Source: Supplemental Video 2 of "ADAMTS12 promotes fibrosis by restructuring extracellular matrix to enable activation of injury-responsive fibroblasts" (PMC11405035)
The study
The authors study ADAMTS12, a secreted matrix metalloprotease, in mouse kidney and heart injury and in cultured human cells, and test what removing it does to fibroblasts.

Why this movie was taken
To track cell migration with and without ADAMTS12. The cells are immortalized human PDGFRβ+ kidney cells on Matrigel. Four panels: top, control cells (label NG, presumably the non-targeting guide RNA); bottom, CRISPR/Cas9 ADAMTS12 knockout (KO); left, vehicle; right, TGF-β (10 ng/mL). Cells were starved, then treated for 24 h before imaging. Cell autofluorescence was imaged by confocal microscopy, segmented and tracked. Cells appear pale on black; lines are computed trajectories, coloured by speed (blue 0, white about 20, red 40 µm/h). Tracks are already drawn in the first frame. Images were taken every 10 min for 18–24 h by the methods (24 h in the text); no clock or length scale bar is printed, and the interval between movie frames is not stated.

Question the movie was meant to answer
Does loss of ADAMTS12 change how fast the cells migrate, with vehicle or with TGF-β?

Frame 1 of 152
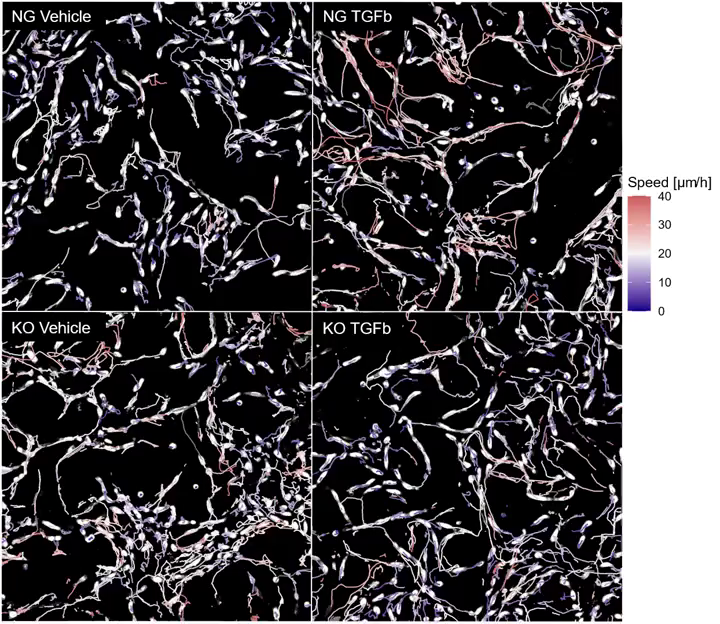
These are PDGFRβ+ kidney mesenchymal cells, the pericyte/fibroblast lineage that gives rise to scar-forming myofibroblasts in injured kidney. Such cells generally crawl by pushing out actin-driven protrusions, gripping matrix through integrins and pulling the rear forward with actomyosin. Here the substrate is Matrigel, rich in laminin and collagen IV. TGF-β typically activates SMAD signalling, raising matrix production, contractility and often motility. ADAMTS12 is secreted and, in other cells, binds fibulin-2, a basement-membrane protein that links laminin and integrins (PMC4012729), so it probably acts on the matrix around the cells, altering their grip or the signals they receive. The knockout tests whether migration, basal or TGF-β-stimulated, needs it.

After 24 h of treatment, most cells in all four conditions are elongated spindles, many lined up end to end in strands around cell-free gaps, as expected if they pull on soft matrix and follow one another; a few remain round. The knockout cells still spread and polarise, so ADAMTS12 is not essential for that. Clearly fast tracks, well above 20 µm/h, make up about 15% of the drawn track area in TGF-β-treated controls, 7% in knockout vehicle, 2% in TGF-β-treated knockouts and under 1% in control vehicle. Because the tracks are precomputed, these differences are hints, not movement seen yet.

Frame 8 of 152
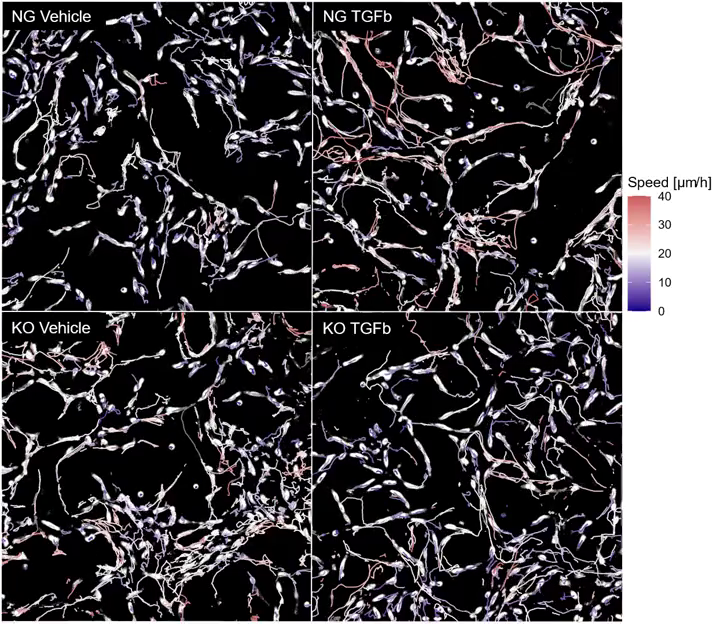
The spindle cells are now crawling, mostly along their own long axes, and they keep their elongated shape as they go, so protrusion at one end and retraction at the other are probably roughly balanced. Most displacements are around a cell length or less. The clearest change is in the TGF-β-treated knockout: a long, bowed link hanging below a small loop of tracks straightens upward over about 40 min (if each movie frame is one 10-min acquisition), then thins in the middle while its two ends draw back into compact, bright bodies. Probably actomyosin tension first pulled the slack link taut and then outdid an adhesion or cell-cell contact; the middle could also have become too thin for the segmentation. Cells without ADAMTS12 therefore still seem to contract.

Scattered round cells, clearest in the TGF-β control, stay put. They are probably poorly attached, resting or dying, and their fixed positions argue that the spindles' shifts are migration rather than stage drift.

The large gaps and main strands keep their outlines in all four conditions, so cells are mainly moving within the existing network. Control vehicle cells are at least as active as the others here, so their bodies show no TGF-β-driven gain in speed yet.

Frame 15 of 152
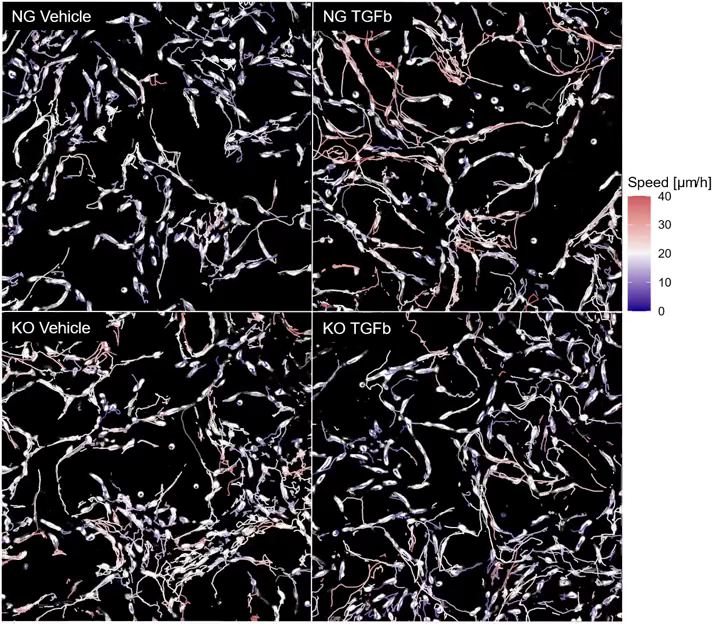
Migration continues along existing paths, and a link that had just failed is being rebuilt. In the TGF-β-treated knockout, the two compact ends left by the thinned, once-bowed link extend again toward each other and, by the end of this stretch, nearly meet as a shallow V. Probably each end sends a protrusion back along the same matrix path, so contacts between cells can break and recover within about 2 h without ADAMTS12. The main strands and the cell-free gaps keep their outlines in every condition. If each movie frame is one 10-min acquisition, this stretch is about 70 min, so a cell moving at 20 µm/h would cover only some 23 µm; the mostly small shifts fit the plotted speeds. Isolated round cells still hardly move, including those in the knockout vehicle gaps.

Speed and net travel are separate properties. In the control vehicle culture, one crowded patch has tangled, relatively fast tracks, yet its cells stay together; they probably reverse or jostle against neighbours, though identity swaps between touching cells could inflate speed there. Close by, a single spindle on a straight, fast track slides steadily down it toward the central branched strand. The cell bodies do not yet reveal a clear knockout effect.

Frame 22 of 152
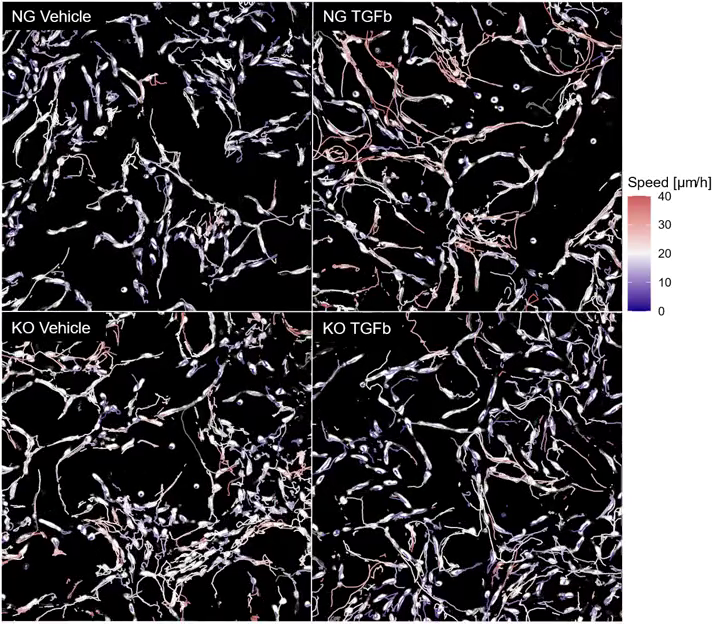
The cells are still creeping and rearranging locally without remodelling the network. In the control vehicle culture, neighbouring spindles along a curved row slide and stretch until they make a more continuous arc, probably because tip-to-tip contacts and matrix pulled into line between cells guide them. Close by, a lone spindle in open matrix stays almost where it was, so an elongated shape does not by itself mean that a cell is travelling. It may be pulling equally at both ends, with no dominant front. The spindle on the straight, fast track does have one: it keeps sliding the same way, toward the branched strand.

In the TGF-β-treated knockout, cells on the curved strand shift along its path, so guided crawling still works without ADAMTS12. Cells in the TGF-β-treated controls also remain on their strands, and the round cells stay put.

At one 10-min acquisition per movie frame, which nothing printed in the movie confirms, this is about 3.5 h in. Neither a TGF-β effect nor a knockout effect on speed is clear from the cell bodies.

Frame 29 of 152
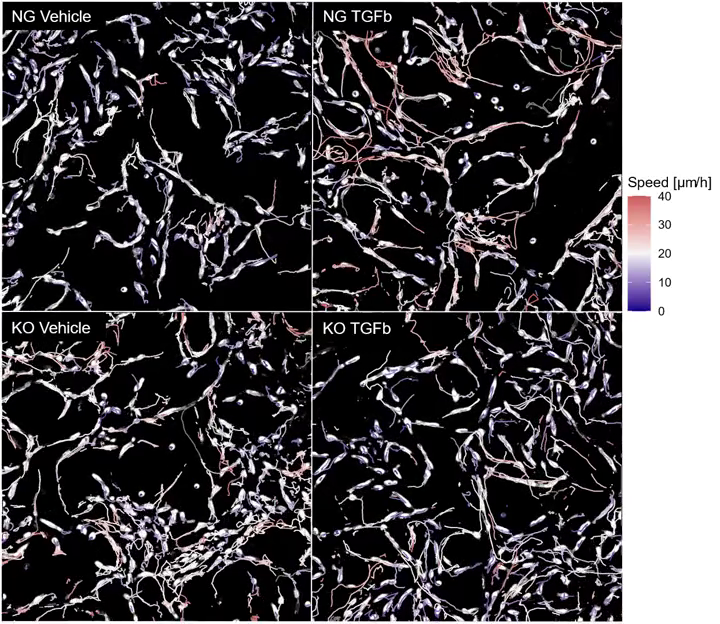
Cells in the TGF-β-treated knockout are pulling apart at some tip-to-tip contacts while others stay lined up, so strands that looked fixed are really temporary chains of moving cells. On the left side of that culture, a near-continuous bridge between two branch points develops a gap, and cells on the strand curving down from it shift farther along, leaving its upper part emptier. Probably one cell moves on or retracts its rear while its neighbour stays, and the contact gives way; a thin tail dropping below the segmentation threshold could look similar. Farther right, cell bodies now fill more of a strand that carries some of this culture's faster tracks.

This refines the earlier notes: the large gaps persist, but individual links do not. One broken bridge cannot be put down to losing ADAMTS12. In the TGF-β controls, spindles also shift along their strands while round cells stay put, and no difference in speed is yet clear from the cell bodies.

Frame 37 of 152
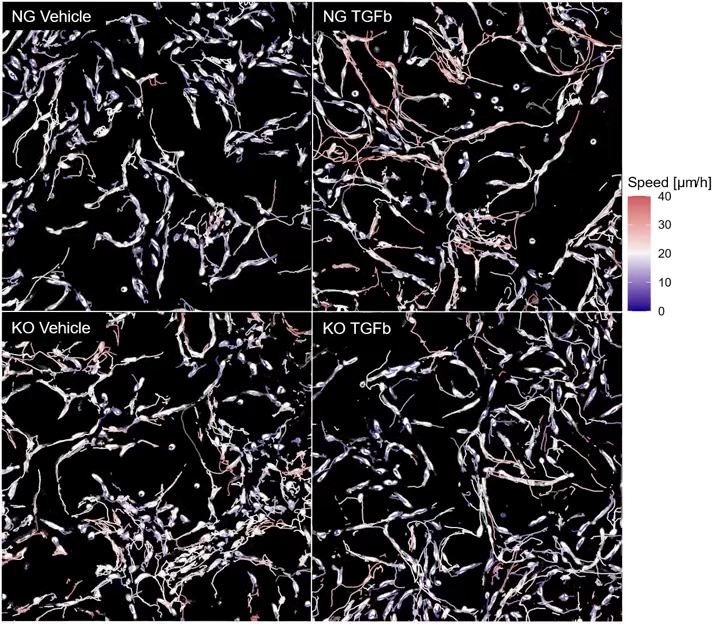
The cells continue to migrate by slow, guided crawling, and in the control vehicle culture the chains they form are holding. The curved row that had closed into an arc is still an arc about 2.5 h later (at the inferred 10-min interval), while its cells shift only slightly. Contacts or aligned matrix there probably hold cells in register, so this chain lasts longer than the bridge that parted in the TGF-β-treated knockout. Two examples cannot show that ADAMTS12 affects how long links last.

Nearby, the lone spindle still makes little net progress; it is probably anchored at both ends, without a dominant front. Two compact, rounded bodies behave quite differently: they creep one behind the other along the same arched track at the edge of the crowded area. A rounded outline therefore does not always mean an immobile cell; these probably crawl with short protrusions and little spreading. In the TGF-β-treated knockout, bodies line the strand with the faster tracks and reach slightly farther out along it, so individual cells without ADAMTS12 can still use such paths.

The isolated round cells in the gaps stay put, and the large gaps persist in all four cultures. The cell bodies still show no convincing effect of TGF-β or of the knockout on speed.

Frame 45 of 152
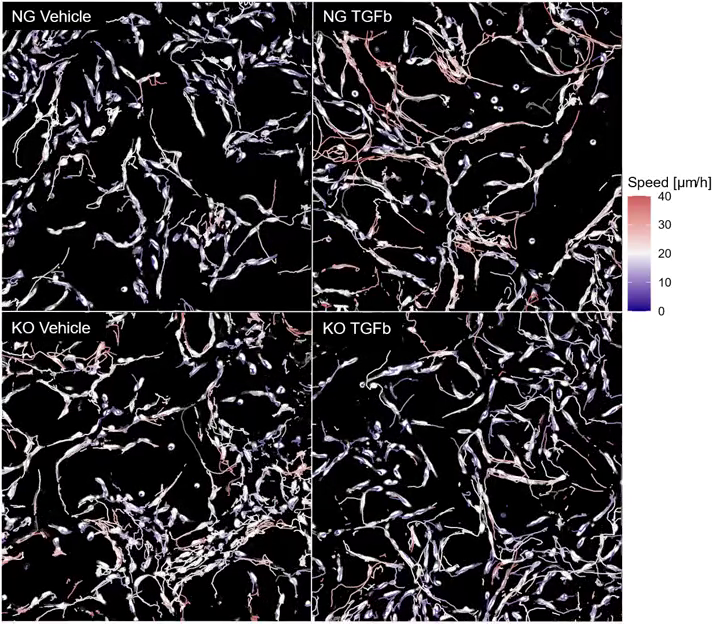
Cells in all four cultures continue to change places along persisting paths, which suggests that the paths guide migration more stably than any one cell's position on them. In the control vehicle culture, spindles climb a side branch near the crowded patch and cross its fork, while the curved row nearby still holds together. At the left of that culture, a small round cell probably divides: it elongates, becomes two-lobed and then forms two touching bodies within about 40 min (at the inferred interval), after which one starts to spread away. A hidden neighbour crawling out from beneath it could look similar. If it is a division, cell numbers can rise as cells migrate, even after starvation.

In the TGF-β-treated knockout, the outermost body on the strand with faster tracks now ends slightly nearer the strand's base. It may have retracted its tip or backed up, although a shift this small could also reflect how the cell edge was segmented. Knockout vehicle cells also shift along their bridges.

TGF-β controls still show the most extensive fast tracks, but the bodies do not yet show an independent speed difference.

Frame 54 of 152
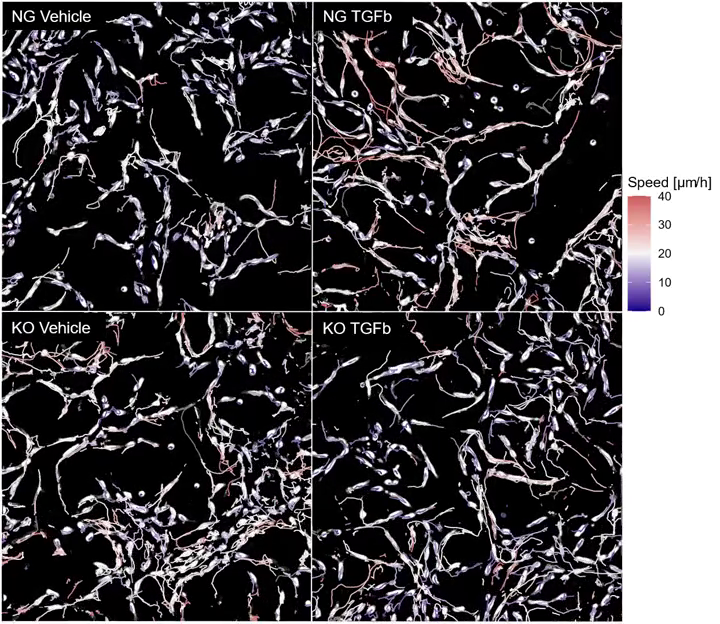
A knockout cell in the TGF-β culture is travelling round the loose end of a strand. A compact body that had been creeping along a crooked track comes up beside a small round cell that stays put, then lengthens as it turns the corner. Because its path follows one drawn track, this is probably one cell extending a new front past an obstacle, not a change of grip on the spot; overlap with a neighbour remains possible. On the loop at the other end of this strand, spindles slide around the curve.

Other cells explore back and forth. On the strand with faster tracks, the outermost body ends still closer to the strand's base. This small, continuing retreat favours real retraction or backing up over the segmentation effect considered before, and suggests that high plotted speed need not mean persistent outward travel.

In control vehicle, the arc that had held for hours opens a gap at its bend, probably as a contact between two spindles gives way, so chains part there too. The two rounded cells keep crawling along their arched track, while the lone spindle hardly moves. TGF-β controls stay on their strands. Over roughly 90 min at the inferred interval, the bodies still do not separate the conditions by speed.

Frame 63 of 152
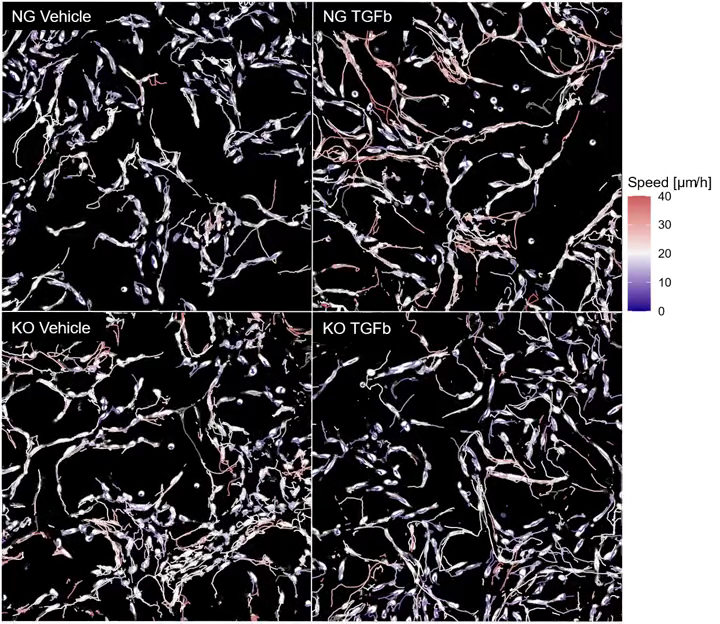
A knockout cell in the TGF-β culture completes its turn around the strand's loose end and heads off along the other side. The body that had lengthened beside the small round cell draws up into a compact shape again, now about a cell length farther on, while the round cell has not moved. Its changes of shape are therefore probably steps in crawling: extend a front, then bring up the rear. So sustained, directed travel is possible with TGF-β and no ADAMTS12.

On the strand with faster tracks, the outermost body reaches back out to about where it was before its retreat. That fits local oscillation, which can register as high speed with little displacement. The two cells show that persistent and back-and-forth migration coexist in one culture.

In control vehicle, the lone spindle barely moves and the curved row keeps the gap at its bend, but two rounded cells go on creeping along an arched track. Motion in that culture as a whole has fallen well below its opening level. TGF-β controls move along intact strands, and knockout vehicle bridges persist. The cultures still overlap too much in body motion for a firm ranking.

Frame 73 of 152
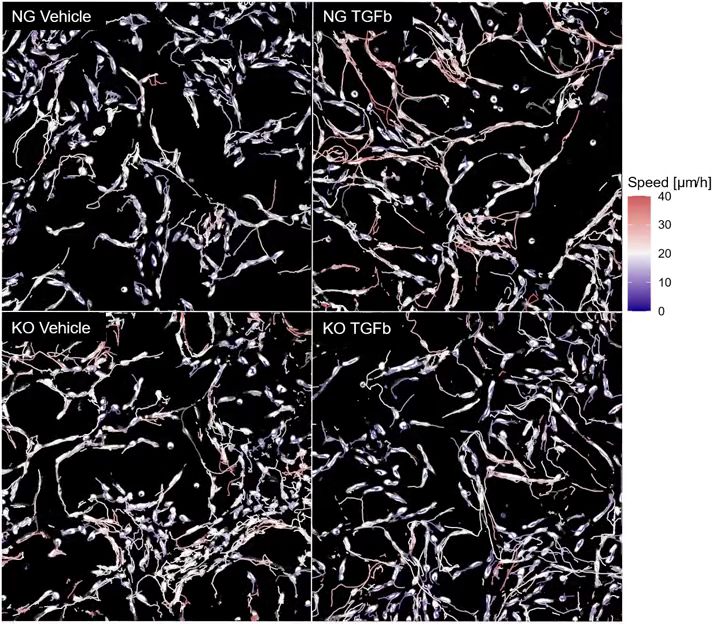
Cells in the TGF-β-treated control also spend time reshaping without travelling, so this behaviour is not peculiar to the knockout. Near the open end of the arc beside the central branch, one cell changes between broader and narrower outlines but stays at almost the same place. It probably extends and withdraws protrusions without settling on a front. Others do travel: a spindle leaving the upper tangle extends outward along a fast track toward the round cells, and bodies reach farther along the strand below them.

In the control vehicle culture, a body in the gap below the upper-left crowd becomes compact and bright. It may have contracted or partly detached; rounding for division is possible, but no daughters are visible. The lone spindle barely moves.

The cultures are now separating. Body motion in control vehicle has dropped to about half its opening level, and the TGF-β-treated knockout has slowed to a similar level, while TGF-β-treated controls and knockout vehicle remain about a third more active. TGF-β therefore seems to keep control cells moving as untreated ones slow, but not cells lacking ADAMTS12. Depletion of medium or crowding could also contribute.

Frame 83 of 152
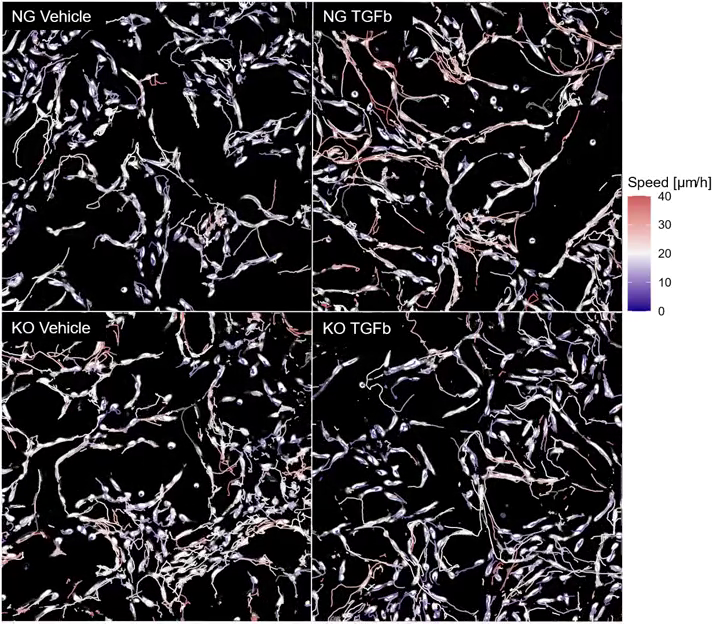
Cells in the TGF-β-treated control are moving outward along their paths. On the strand crossing below the round cells, leading bodies push toward its previously empty end, and the spindle from the upper tangle advances about half a cell length farther along its track. Between them, a cell that had been round for hours lengthens into a spindle and reaches back to the tangle. It was probably alive but poorly spread, and regained its grip, so not every round cell is dying. The reshaping cell beside the central branch stays in place throughout, still without a dominant front.

In control vehicle, the compact bright body below the upper-left crowd lengthens again and puts out a pointed end. It was therefore probably contracting and re-spreading rather than dividing. The lone spindle holds its place.

Knockout cells still line their bridges and, with TGF-β, the faster strand, without clear net advance there. Body motion keeps the contrast seen before: TGF-β-treated controls are now about one and a half times as active as TGF-β-treated knockouts or control vehicle, with knockout vehicle close to the TGF-β controls. Losing ADAMTS12 thus goes with low motility under TGF-β but not under vehicle.

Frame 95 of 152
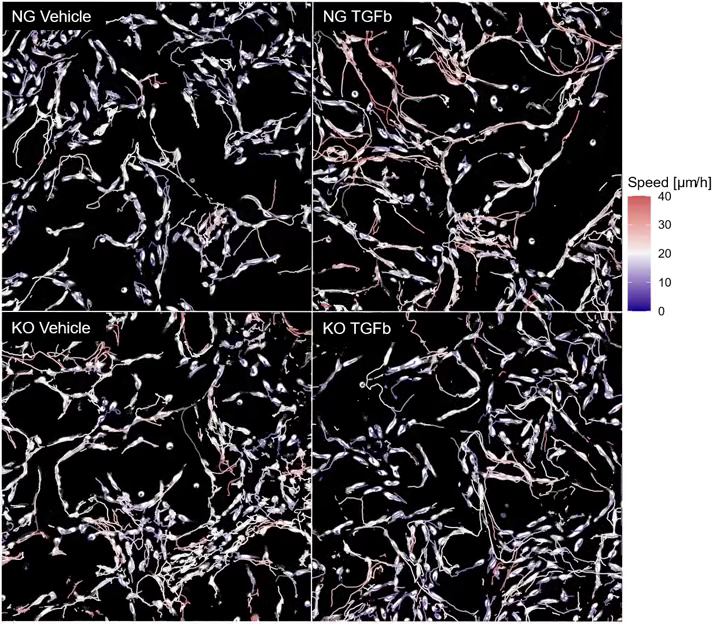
Cells in the TGF-β-treated control keep travelling while their network stays whole. On the strand below the round cells, bodies advance to its far end and fill the bend that was empty, so a path drawn only as a track becomes a continuous chain. At the arc beside the central branch, a broad body still reshapes without travelling, so it probably lacks a dominant front.

In the knockout vehicle culture, the short row of spindles crossing the large gap loses its contact with the thicker bridge: the link thins and a gap opens over about an hour (at the inferred interval), probably because a cell shortened or moved off. The thicker bridges around the gap persist. Short chains may hold less well because fewer neighbours and less aligned matrix support them.

In control vehicle, one spindle crosses a junction and starts outward along a bare path into open matrix, so single cells can still advance there although the culture as a whole has become quiet. Isolated round cells in the gaps mostly remain fixed. Control vehicle and TGF-β-treated knockout cells now show only about 60% of the body motion of TGF-β-treated controls, and knockout vehicle stays nearly as active as those controls.

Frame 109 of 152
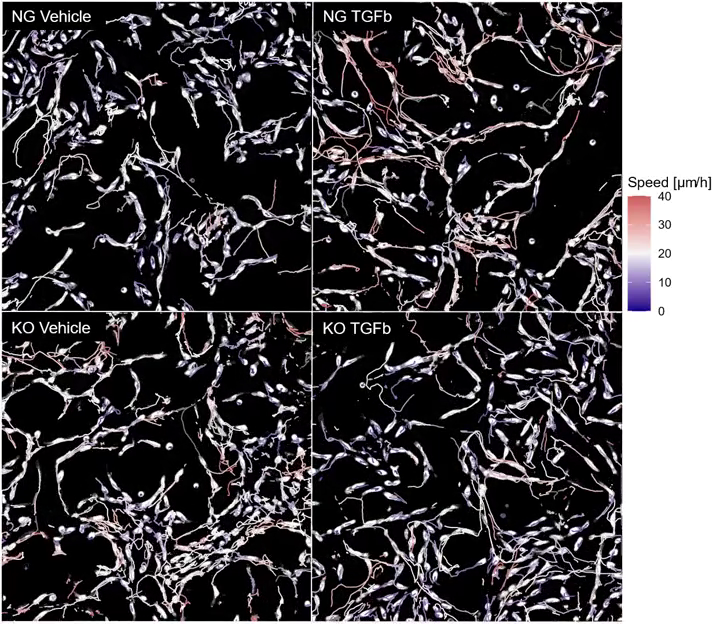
A knockout cell at the tip of a chain in the vehicle culture is probably entering division. The leading spindle that juts from the dense region into the large gap withdraws its tapered end, leaving a speck at its old tip, and becomes a compact sphere within about half an hour (at the inferred interval). It then lengthens along the chain's axis and develops a waist by the end of this stretch. Simple detachment could also round a cell, but elongation with a waist fits mitosis better; in other cells, thin retraction fibres keep such a rounded cell anchored to its former footprint (PMC7614879).

Across the same gap, the short row comes apart at its bend. One spindle tilts away and the other straightens toward the isolated round cell, so this chain, already cut off from the thicker bridge, divides into separate cells. The round cells and larger bridges stay fixed.

In control vehicle, the advancing spindle stretches farther into open matrix while most neighbours barely move. TGF-β-treated controls and knockout vehicle cells remain about one and a half times as active as TGF-β-treated knockouts or control vehicle, so the late contrast between cultures persists at about 18 h.

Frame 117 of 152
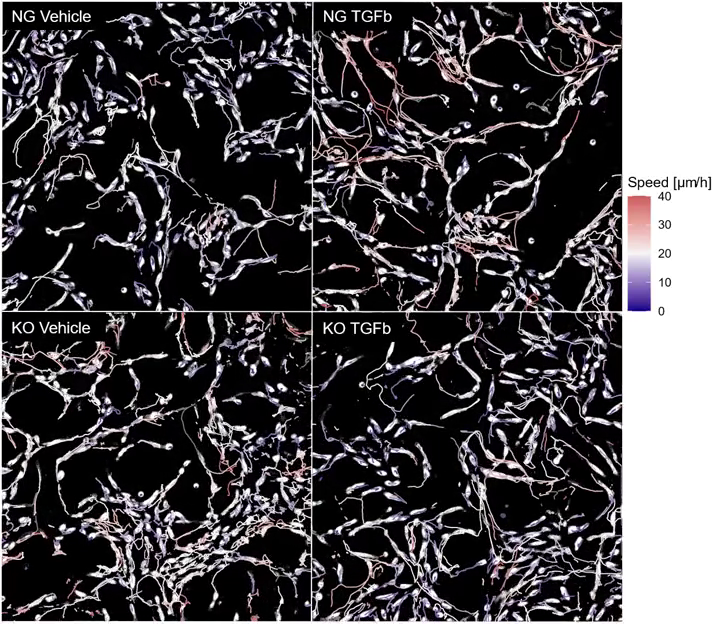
The leading knockout cell in the vehicle culture separates into two, completing what is probably a division. Its waist pinches within a frame or two; the inner body then lengthens back toward the dense region, while the outer one stays near the tip and a small bright body fills out where the mother's old tip had been. The chain thus becomes longer mainly because one cell has become two that are spreading in opposite directions, not because a leader crawled steadily forward. In other cells, daughters respread along retraction fibres and reoccupy their mother's footprint (PMC7614879), which fits the outer body's growth at the old tip. Cells lacking ADAMTS12 can therefore probably still divide and respread; one case says nothing about their rate.

In the short row across the same gap, the outer spindle extends until it touches the isolated round cell. In control vehicle, the advancing spindle is now stretched far into open matrix, so sustained outward extension occurs with ADAMTS12 too. Overall body motion is now about twice as high in TGF-β-treated controls and knockout vehicle as in control vehicle, with TGF-β-treated knockouts also low. One field per condition still cannot separate the knockout from local circumstances.

